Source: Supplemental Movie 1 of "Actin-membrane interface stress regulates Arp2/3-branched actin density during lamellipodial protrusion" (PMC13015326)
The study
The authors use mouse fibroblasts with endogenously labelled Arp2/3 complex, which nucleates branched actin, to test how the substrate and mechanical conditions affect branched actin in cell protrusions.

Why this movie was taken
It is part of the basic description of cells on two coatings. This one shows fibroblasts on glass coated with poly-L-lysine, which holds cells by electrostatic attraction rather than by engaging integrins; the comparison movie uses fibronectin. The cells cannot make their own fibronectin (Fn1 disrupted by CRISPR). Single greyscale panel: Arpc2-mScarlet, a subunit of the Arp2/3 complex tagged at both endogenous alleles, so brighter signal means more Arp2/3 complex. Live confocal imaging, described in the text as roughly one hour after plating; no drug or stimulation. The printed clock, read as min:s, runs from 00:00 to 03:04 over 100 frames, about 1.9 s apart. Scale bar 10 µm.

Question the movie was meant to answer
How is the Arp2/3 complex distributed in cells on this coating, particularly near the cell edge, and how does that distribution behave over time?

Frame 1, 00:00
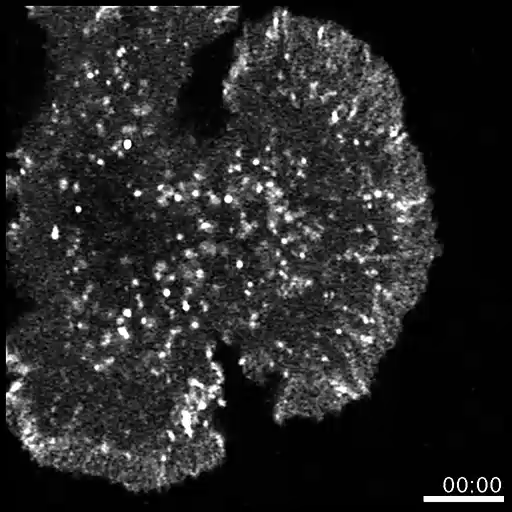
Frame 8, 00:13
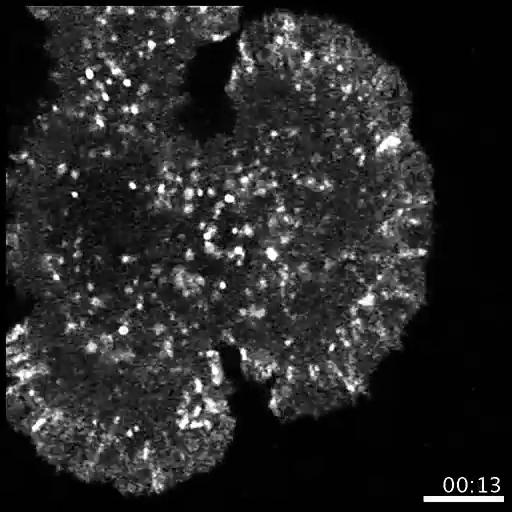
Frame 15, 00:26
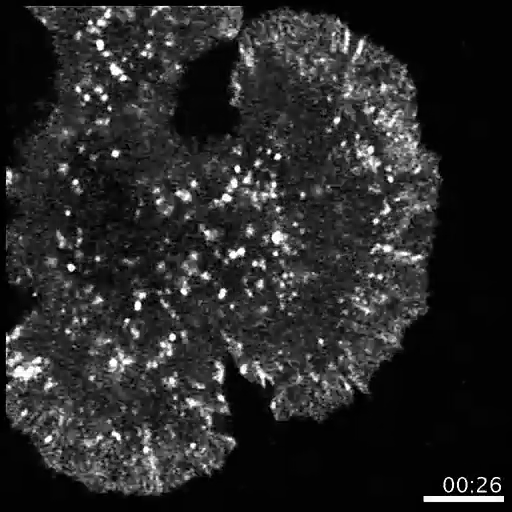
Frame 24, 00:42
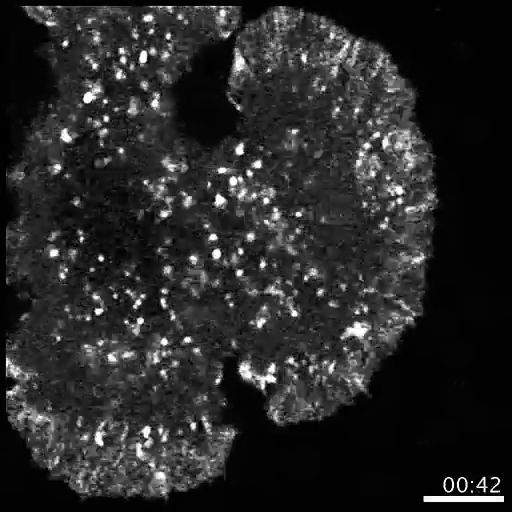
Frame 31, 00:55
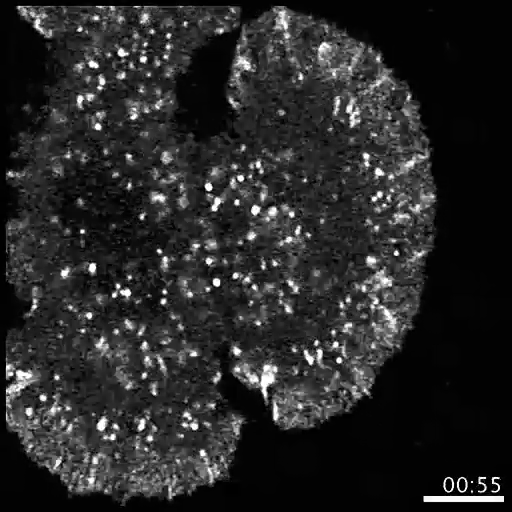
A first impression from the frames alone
Arp2/3 pattern slides inward at about 0.3 µm/s, unusually fast for a fibroblast lamellipodium. Seen: mottle, streaks and puncta move inward in every lobe, measured in the notes at 0.2-0.36 µm/s (about 12-20 µm/min), while deeper puncta share no drift. The notes cite only about 1.6 µm/min for rat fibroblasts on the same coating, so this is roughly tenfold faster and the background does not explain it. Inference: either a nearly unclutched network is driven back at close to the full assembly rate, or part of the motion is a travelling pattern of Arp2/3 binding (a phase wave) rather than material transport. A wrong time or length calibration must also be excluded.

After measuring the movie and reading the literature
Fast inward Arp2/3 flow, but calibration is contradictory
In the one poly-L-lysine cell of this movie the Arp2/3 pattern near the edge slides inward, nominally at about 20 micrometres per minute, but the paper's own kymograph of the same recording implies roughly a third of that, close to the actin flow the authors already report, so the inward flow is real while its exceptional speed is not established.

What decides the claim could not be tested here: the raw frame interval and pixel size, and actin speckles beside Arp2/3. The one generality test came out against it: 0 of 3 other poly-L-lysine movies show the fast flow.

Fibroblasts that cannot grip through integrins should let new actin slide back from the edge more freely. In this single cell the Arp2/3 texture does move inward. Five of six peripheral windows, facing different directions, give 3.4-5.1 pixels per frame, while four of four interior windows hardly move; the sixth loses the motion after one frame. Kymographs show streaks travelling inward and slowing. By the movie's bar and clock, speed is 0.32-0.35 µm/s at 2-4 µm from the edge and about 0.13 at 8-10 µm. Dim texture moves at nearly the speed of the whole and edge advance does not alter it. I infer a flowing network rather than a travelling wave of binding, but matches fade within about three frames and no actin label is present.

Unusual speed is weaker. The authors already report faster flow on poly-L-lysine, from bleached GFP-actin: median about 4.6 µm/min and none above about 8.4, against about 2.9 on fibronectin. The movie nominally gives 15-21. But the paper prints a kymograph of this recording, which I rebuilt. It spans about 200 frames along a line that is 9 µm by the movie bar yet labelled 5 µm, and its 60 s bar implies about 2.9 s per frame instead of 1.86. One streak reads about 17 µm/min by the movie and about 6 by the figure; the latter agrees with the actin data.

Neither calibration wins. For the movie: panel and movie bars agree for this cell, a nucleus-like shadow looks normal in size (by eye), and one shared time bar cannot suit both movie clocks. For the figure: puncta are broad and the Arp2/3 zone deep by the movie bar. The fibronectin panel bar is half its movie's.

The other poly-L-lysine movies are weak tests because of longer intervals or a different tag; the one fibronectin movie also lacks the flow. The 1.6 µm/min comparison is one rat cell; that paper gives up to 7 µm/min in lamellipodia.

Verdict: inward flow seen in one cell and already the paper's point; the tenfold anomaly is not established.

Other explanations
1) Movie calibration right and this one cell truly flows at 15-20 µm/min (about 45%). For: panel and movie bars agree for this cell (81 v 80 px); clock is non-round and differs between movies; the Fn line is 4.65 µm by its movie bar, so '5 microns' may fit only the Fn kymograph; both kymographs share a time bar although clocks give 1.86 and 2.25 s; a dark nucleus-like area about 130 px by eye would be 16 µm, not 9 (automatic segmentation leaked). Against: two- to fourfold above Fig 1E; smallest puncta 0.53-0.56 µm v 0.36 in Fn (0.29-0.31 if the line is 5 µm); signal halves about 10 µm from the edge, while Fig 1D FWHM is about 2 µm, maximum 4.5; 0 of 3 other PLL movies. The Fn panel bar is half the length of its movie bar, so labels in this preprint are inconsistent.
2) Phase wave of Arp2/3 binding (about 10%, untested). Against: fine texture translates with bright features.
3) Centripetal ruffles or folds, which the paper describes by SEM on PLL (about 15% as a contributor to streaks, untested). Against: dim fine mottle also moves.
4) Drift, repeated frames or compression (<2%): still interior and opposite flow directions exclude drift.

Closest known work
Nearest: the source paper PMC13015326 (opened): faster actin flow on PLL than on fibronectin in the same cell type; differs in marker (actin) and is two- to fourfold slower than the movie's nominal speed. PMC2535565 (opened passages): REF-52 on poly-L-lysine, uniform 1.6 µm/min; lamellipodia 0.5-7 µm/min across cells, fastest early in spreading, so the first reader's tenfold gap rests on one slow example. Here speed falls with depth instead of being uniform. PMC5778112 (opened passages): Jurkat flow 85-95 nm/s without VCAM-1, about 15 nm/s with it; same clutch logic, different cell. Not opened: PMC3391238, PMC12517506, PMC7407199. Left as new: only the depth profile in one cell and a nominal speed whose calibration is disputed.

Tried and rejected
Drift, repeated frames, random-match bias. Pixel size from puncta width and from a nucleus-like area: opposing answers. Bright v dim test half failed, since clipping left the bright class empty. Whole-cell grid dilutes the flow. A first velocity run on other movies returned nothing and was redone. Literature searches: checks.

